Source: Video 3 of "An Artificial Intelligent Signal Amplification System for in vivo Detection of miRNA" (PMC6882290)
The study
The authors design a pair of synthetic double-stranded DNAs, SQ (signal and quencher strands) and FP (fuel and protect strands), intended to react by strand exchange with a target microRNA and amplify a fluorescent signal. They test it in solution, cells, mice and human liver samples.

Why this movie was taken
It is part of the microscopic characterisation of the probes, without cells. By file order and text it should be SQ and FP with the target miR-484; Movies 1 and 2 show SQ/FP, and the file has no caption or label to confirm this. The sample, diluted with NiCl2, was placed on cleaved mica for 10 min and imaged by high-speed atomic force microscopy in Milli-Q water (ac mode, 200 × 200 pixels). There is one panel and no fluorescent marker; the dark-to-bright orange scale presumably reports height. Frame interval, scan size and the moment of target addition relative to the first frame are not given.

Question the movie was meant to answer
How do the individual molecules on the surface look and behave over time when SQ, FP and miR-484 are together?

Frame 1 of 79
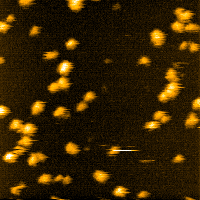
The system is a cell-free set of short nucleic acids, presumably the SQ and FP duplexes with miR-484. By design, the microRNA should pair with exposed bases on SQ and trade places with one of its strands, separating signal from quencher. The fuel strand of FP should then free the microRNA to open another SQ, so one target acts many times. Nickel ions probably bridge the negatively charged DNA backbones and the negatively charged mica, holding molecules loosely enough to move yet long enough to be scanned; in other work, DNA on about 1 mM nickel is loosely bound and still changes shape (PMC12478299). The movie asks how they move, meet and separate.

Several dozen particles are already adsorbed, with bare mica between them. Many are compact and isolated, but others touch as pairs or short chains, such as the two-lobed particles in the close-up. These could be bound complexes or simply neighbours that landed together, and the tip broadens short duplexes into blobs, hiding their strands. The tallest particles may be stacked or aggregated DNA, and some compact ones may not be DNA at all, because nickel salts precipitate as white dots on mica (PMC12478299); a few faint, low ones may be single strands or weakly held molecules. Ragged edges and isolated streaks along the scan lines suggest some molecules shift or are dragged during scanning. Height alone cannot identify strands or tell whether exchange has begun.

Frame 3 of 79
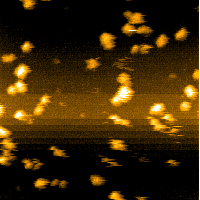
Most of the DNA particles stay bound to the mica and keep their neighbours, so the nickel-bridged layer is largely stable at this interval. The three-lobed cluster, the close pair near the middle of the field and the row of three near the bottom all survive. The large common sideways displacement is a shift of the scan area partway through a disturbed scan, which also slants particles and brings new ones into view. The bright band is a height-baseline change, so the whiter particles have not grown.

Against this background, a few molecules do behave individually. The particle touching the two-lobed pair leaves it, and one of similar size appears on formerly bare mica a short distance away and is still there now. It probably detached and hopped, though desorption plus a fresh arrival is possible. That contact was therefore weak or short-lived. Its loss could follow complex dissociation, simple surface diffusion or a push from the tip, and is not evidence of strand exchange.

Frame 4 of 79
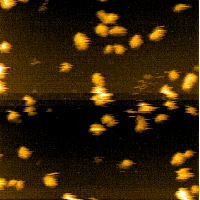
The surface DNA now looks like two populations, one firmly held and one that moves or leaves between frames. The firmly held molecules keep their contacts while the whole field drifts again: the cluster at the top, the pair beneath it, the stacked central particles and the lower row of three all persist.

The mobile molecules change individually. A compact particle has left its site below the centre, and one of similar size now sits almost touching the neighbour above, on formerly bare mica. It probably hopped, though the elongated neighbour could instead have separated into two while the lower particle desorbed. In the close-up, the ragged fourth member of a loose group is gone and three remain. Line-by-line streaks also fade from one patch of mica and appear in another, probably from weakly held DNA moving faster than the tip scans.

Loose nickel bridging or tip pushing explains these encounters and losses as well as strand exchange does, so no reaction step can be assigned.

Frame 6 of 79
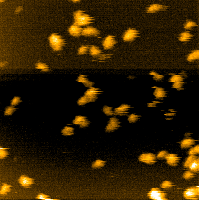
Weakly held DNA is still swapping between a mobile and a settled state, while the anchored molecules keep their contacts. In the central group, a broken streak beside the uppermost member has become a compact particle that stays put over successive scans. This supports the earlier idea that streaks are molecules moving faster than the tip scans, and that nickel bridging can catch them. The reverse may be under way nearby, where two particles have broken into streaks, as if losing their hold. New streaks also flicker under the pair below the upper cluster, suggesting a passing molecule.

Toward the lower right, a free particle has gone and a touching pair has become a row of three. The lost particle may have hopped there, though fresh adsorption is possible.

The central stack's apparent bend is scan drift, since its neighbours shift likewise. Encounters on this surface are thus reversible, but none identifies strand exchange.

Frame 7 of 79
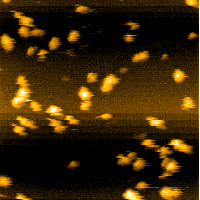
Molecules that seemed to be losing their hold have regained it, so the loose state is reversible. The two streaked particles beside the central group, described earlier as possibly detaching, are now compact again in matching positions, one beneath a larger neighbour and one standing alone. They probably stayed tethered by a few nickel bridges and wobbled faster than the tip scans, then settled.

The row of three near the lower right has regrouped: its last member now lies closer to the first, and the middle one appears to touch the first rather than the last. Scan drift, which accounts for the large common displacement and slanting, would shift molecules on the same scan lines together, so this looks like real sliding or a tip push.

Under the upper cluster, one member of the pair has turned ragged and streaks now reach onto formerly bare mica, suggesting another loose molecule. Most other contacts survive, and nothing here distinguishes strand exchange from surface motion.

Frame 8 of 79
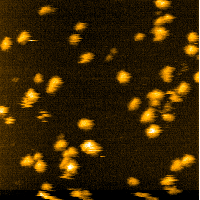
Most DNA remains anchored on the mica while a few weakly held molecules loosen at their sites. After another large scan displacement, the upper pair, its elongated neighbour and the lower cluster keep their contacts. The lone particle below the central stack has broken into separate streaks, and the stack's lower member is ragged while its taller partner stays compact. Probably one molecule shifts between scan lines while its partner keeps more nickel bridges, though tip dragging could do the same.

The lowest particles hold on: the small one above the tall elongated particle is still in place, so even a small, isolated molecule can keep its bridges through a strongly disturbed scan.

The group of three now appears in a steadier part of the scan, and its last member still lies just below the middle one, about one particle width nearer to the first than in frame 6. The regrouping seen in frame 7 was therefore a real slide, or a push by the tip, rather than a product of the scan slant, and the molecule has settled in its new place. No change here marks strand exchange.

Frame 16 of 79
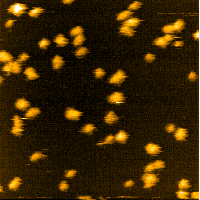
The DNA layer keeps its split between anchored and mobile molecules, and newly scanned mica carries a similar mix of lone and touching particles. The scan area has drifted so far that the cluster formerly near the top, with its elongated neighbour and the compact particle above, now lies near the bottom. These contacts persisted, as did the two smaller particles lying close together, so many nickel-bridged positions outlast several scans.

Around them, contacts turned over. Before the lower-right pair left view, its members separated and a ragged two-lobed particle appeared alongside as the lump just below vanished, probably a hop. Later a small companion settled beside a previously lone particle and stayed, while a ragged one appeared briefly on bare mica nearby and was lost. In a long-touching pair, the smaller member now trails a streak, suggesting loosening or tip drag.

Adsorption, hopping and desorption explain all this; strand exchange remains unresolved, and drift makes counts across the field incomparable.

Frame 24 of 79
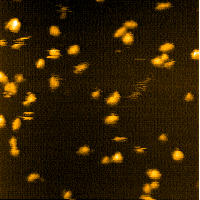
Several settled molecules have now come loose, so "anchored" and "mobile" look like states a molecule can switch between rather than the two fixed populations I described earlier. The lowest member of the four-part stack in the upper field detached, moved away over successive scans and settled briefly beside a lone particle. Both then broke into streaks, and only a faint, scattered trail remains around their sites. Contact may have weakened their hold, but tip pushing could have driven both, and this encounter alone does not show strand exchange.

The large isolated particle left of the central column turned ragged, then to faint streaks, and its site is now bare. That order suggests nickel bridges failing progressively before desorption or escape along the mica. Nearby, the vertical row of three lost its middle contact.

Loosening is not always terminal: the pair member that trailed a streak is compact again beside its partner, and the three-lobed left cluster persists.

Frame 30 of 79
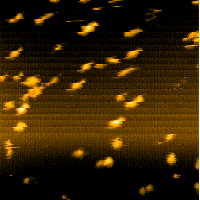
Loosened molecules here take at least three paths: escape, roaming, or recapture. The isolated particle above the centre-left went from compact to ragged to bare mica within two scans, and did not return at its site, repeating the earlier loss. Near the lower right, the large particle above a pair left its place, wandered ragged over several scans until it lay beside a lone neighbour, then vanished while that neighbour stayed. A smaller particle appeared below; it could be a new arrival or a remnant.

Beneath the central column, a molecule that had been mostly streaks is now compact, probably caught by new nickel bridges. In the upper trio, the lowest member turned ragged, then resettled apart from its partners.

Another molecule shuttled between two neighbours without lasting attachment, so these encounters look more like surface diffusion or tip pushing than stable binding; strand exchange remains unproven. The current slants and bright band are a scan shift and baseline change.

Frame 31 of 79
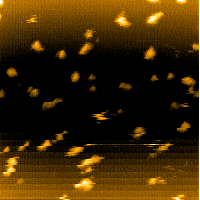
Most molecules that can still be compared kept their hold on the mica, while a few came loose or split. The scan area has slid so far sideways that the left-hand group now sits at the right edge, so the rest of the field is largely other mica and its differences are not reaction events. The large upper member of this group and the two smaller particles beside it persist, as does the compact particle beneath.

Just below the cluster, the tall particle next to a compact neighbour is now only a few streaks. Its nickel bridges have probably loosened, though the tip may have pushed it. Lower down, the ragged elongated particle now reads as a taller upper lobe and a fainter lower one with a gap between. This could be two touching molecules parting, but a long single-line streak at the upper lobe points to tip disturbance.

Neither change identifies strand exchange.

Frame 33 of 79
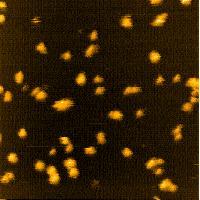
Nickel bridging recaptured loose molecules over this interval, while others met neighbours only briefly. With steadier scans straightening the earlier slants, the streaked central particle is compact beside its small companion and stays so, evidence that it settled rather than escaped. The streaked molecule at the right edge has probably also resettled, since a small compact particle now lies above its neighbour. A streaked particle in the upper left remains at its site throughout, as if tethered yet still wobbling.

Two contacts changed. Below the right-edge chain, a large particle appeared beside a two-lobed one, then vanished, leaving the two lobes in place. In the close-up, a new particle joined a previously single one. No nearby particle disappeared to supply it, so fresh adsorption or a longer hop is likely. A lone molecule between these sites also seems to have hopped to a lower position.

Most pairs persist. These encounters leave partners intact, so they do not identify strand exchange.

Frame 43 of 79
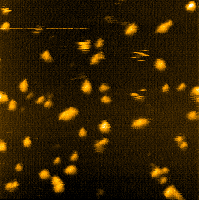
Molecules around the lower centre are unusually mobile here, forming and breaking contacts over successive scans. The upper member of a touching pair left, and a similar particle settled above on bare mica and stayed, probably a hop. Two lone neighbours vanished at the same time, so either could also have supplied it. Later the vertical pair below lost its lower member, and the large particle to the right dissolved into streaks. A similar large one then lay against the small neighbour, and the two now look like one elongated body. Another particle pressed beside the central one, then drew apart.

The new feature is shrinkage. A large particle near the left edge loses about half its footprint in a single scan, at frame 34, and stays small at nearly the same site. The touching pair above thins more gradually, to about two-thirds of its footprint by frame 43, leaving two small, separated lobes. Neighbouring large particles keep their size, so a blunter or sharper tip is not the cause. Part of each assembly probably detached. A line of tip disturbance crosses just beside the left-edge particle in the scan where it shrinks, which makes removal by the tip a strong candidate there. Strand separation would fit too, as would loss of a stacked neighbour.

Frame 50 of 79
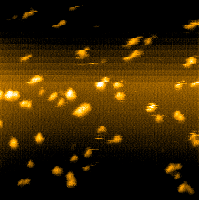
Mobile molecules are trading sites around the lower centre and right, and brief settling is proving a poor sign of firm attachment. Two streaked molecules right of the central groups became compact, as if newly bridged by nickel, yet both had left within a few scans. As the lower one vanished, a similar particle appeared beside the elongated right-hand neighbour, probably a hop. After a restless spell, three smaller particles occupy that neighbourhood instead of two. The elongated body may have come apart, though a new arrival could have added the third.

The tall central particle turned ragged and left bare mica, while a similar one settled beside the small left-hand pair; it may have moved there. Its small neighbour also disappeared, but one now lies near that site.

A large bottom-cluster particle shrank and stayed small, again suggesting partial detachment. A faint scan-line trail beside it at that moment favours tip removal over strand exchange. The present bright band is a baseline change, not growth.

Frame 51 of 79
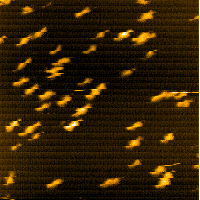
The molecules that can still be followed keep their nickel-bridged sites while the scan area slides sideways by a large part of its width. The former lower-left group has crossed to the lower right: its lone particles, its elongated particle and the tall body of the bottom cluster beside its compact neighbour return in the same arrangement. The right-hand chain probably holds the elongated particle from the old left edge. These contacts therefore survive, while the rest of the field is largely other mica, so its differences are not molecular events.

Particles across the whole field are drawn out along the same slant, which is drift during the scan rather than stretching of the DNA or joining into rods. The chain in the centre may therefore be separate neighbours smeared together, not a new complex. An isolated streak beside it fits a loose molecule moving faster than the tip scans; the long single-line streak leaving the right-hand chain more likely reflects tip disturbance. The bright band has gone while particles that lay in it remain, supporting the baseline explanation. Nothing here bears on strand exchange.

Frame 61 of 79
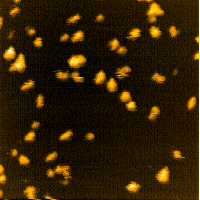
Most DNA keeps its nickel-bridged sites, while a few weakly held members of groups come loose. Steady scans over a shared downward drift show the diagonal chain of compact particles and most pairs intact, and they restore compact outlines, supporting drift as the cause of the slants in frame 51.

The hook-shaped body in the lower left shows uneven attachment within one assembly. Its upper part stays beside a small neighbour while its free arm changes from smooth to ragged, and it is now in broken fragments. The arm is probably wobbling on few bridges, or several touching molecules are parting.

Above it, the lobe beneath the largest particle has pulled away from that particle and is itself ragged. Near the right edge, the ragged neighbour of a compact particle broke into streaks and vanished early, leaving bare mica and its partner in place.

Partial detachment and tip pushing explain these losses as well as strand exchange does.

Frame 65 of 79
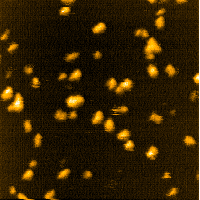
A mobile DNA particle approaches a settled pair step by step and docks. Beside the upper central pair, the ragged particle first becomes compact. It then slides toward the pair, leaving streaks below it, lies ragged against the smaller member, and ends as a compact body joined to it. Its displacement exceeds the shared downward drift, so this is real motion, probably diffusion on loose nickel bridges ending in capture. The joined body is taller, which could mean overlap or binding, but one scan cannot show that it lasts.

Two elongated molecules, at the left and right margins, change orientation almost in place, suggesting that a few bridges act as pivots. The two-lobed particle at lower right becomes compact and taller early and stays so, perhaps by folding together or gaining a molecule. The particle above the diagonal chain settles, then streaks again, evidence of reversible tethering. The hook-shaped assembly drifts out of view unresolved. Nothing separates strand exchange from surface contact or tip pushing.

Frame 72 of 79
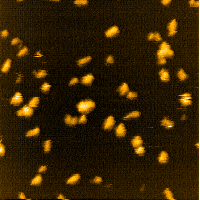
The docked molecule fails to stay, so its capture was a reversible encounter lasting several scans. It first parts slightly from the small member of the upper central pair, rejoins it tall and streaked, then shifts against the larger member and vanishes, leaving the pair apparently intact. Its extra height with ragged edges fits a molecule wobbling over or against its partner rather than stable binding. A tall, streaked particle now appears on formerly bare mica near the right margin, possibly the released molecule after a hop, though another arrival could explain it.

The uppermost left-centre particle broke into streaks and was lost. At the left, the triangular body has opened into two touching lobes, suggesting an assembly of neighbours rearranging, while the elongated molecule below turned almost in place, again like a pivot.

The lower-right two-lobed particle alternates between elongated and compact from scan to scan without losing footprint overall, so its two parts open and close reversibly and the compaction reached by frame 65 was one phase of this. Strand exchange remains unproven; tip pushing could contribute throughout.

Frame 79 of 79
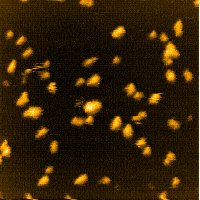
The mobile DNA molecules make repeated, reversible visits to settled neighbours. The tall, streaked particle at the right margin is gone by the next scan, and a similar one lies partway toward the upper central pair. It joins that pair for several scans, becomes ragged, then parts and leaves both members in place. This strengthens my guess that it was the earlier visitor, although its identity is still inferred.

The upper member of the pair below the diagonal chain likewise leaves its partner, sits unusually tall against the chain's end, then returns lower and ragged beside the partner. Its temporary height suggests overlap or a loosely held molecule rather than lasting growth.

Assemblies also come apart. At the left, the smaller lobe of the opened body separates in the first scan, stands alone as a small particle for several scans and is gone by the end, while the rest of the body stays; here the detached piece itself can be followed. The low pair at upper right now has separate lobes, and the lower-right particle closes and opens again, ending two-lobed. Strand separation could do this, but so could touching duplexes parting on loose nickel bridges, or tip pushing. The movie ends showing surface encounters and exchange of neighbours, without identifying strand exchange.

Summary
The system is a cell-free layer of short nucleic acids, presumably SQ, FP and miR-484, probably held on mica by nickel bridges; some compact particles could instead be nickel-salt deposits, known from other work (PMC12478299). By design, miR-484 trades places with a strand of SQ and the fuel strand then releases it for reuse; the movie shows particles, not strands. Time is known only as frame number.

Most molecules keep their sites and neighbours between comparable scans, while a minority move. By frames 3–4, some leave contacts and appear nearby. In frames 6–8, streaked molecules become compact again and one member of a row slides to a new place, so loosening can reverse. Around frames 24–30, settled molecules turn ragged and then vanish, roam or resettle, making anchored and mobile look like interchangeable states. From about frame 34 to frame 50, hopping is frequent and a few assemblies lose a third to a half of their footprint. Large scan slides, as at frames 31 and 51, carry most individuals out of view, but those that can be matched keep their arrangement. In frames 61–79, a mobile particle docks on a pair, disappears, and a similar one visits again, while a lobe leaves a body at the left. The layer ends much as it began in kind: lone particles, touching groups and bare mica.

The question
The movie answers partly. It shows how molecules look and behave: compact or lobed particles, mostly anchored, with some hopping, wobbling, pivoting, meeting neighbours and leaving (frames 3–8, 24–30, 34–50 and 61–79). The visits at frames 65–79 are the clearest encounters, and they leave the pair apparently intact.

It does not show that SQ, FP and miR-484 react. Tip broadening hides strands, particles carry no identity, and shrinkage or opening (frames 34–47, 72, 79) could be neighbours parting or tip removal. Without the time of target addition, a before-and-after comparison is impossible, and drift prevents counting reaction products. Movies 1 and 2, presumably SQ/FP without target, already contain ragged, hopping and touching particles, and roughly four in five particles stay put from scan to scan in all three movies, so this mobility is not evidence of the target. The present layer is more crowded (about 37 particles per field against 10–17) with larger particles, which would fit assembly but equally a different loading, scan size or tip; these are not given.

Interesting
1. Molecules pass through a ragged or streaked state before escape or recapture (frames 6–7, 24, 30). This could reflect failing and re-forming nickel bridges. I am fairly sure of the behaviour, less of the cause; in other work, weakly bound DNA on mica is also moved by the tip (PMC12478299). Varying nickel concentration and tip force, using one duplex of known length, would separate bridging from pushing.

2. The upper central pair receives similar visitors repeatedly and then keeps both members (frames 65–79). This could be weak pairing, or a tethered molecule diffusing locally. I am moderately sure of the visits but not that it is one molecule. Faster scans with bulky tags on chosen strands, compared with scrambled microRNA, would test sequence dependence.

3. Two large particles each lose about half their footprint within one scan and stay small, while others keep their size (frames 34 and 47). This could be strand loss, an unstacked neighbour or tip removal. I am fairly sure of the shrinkage; a tip-disturbance line or trail beside the particle at that moment makes tip removal a strong candidate. Low-force imaging with timed target addition, alongside single-molecule measurement of signal–quencher separation, could distinguish these.

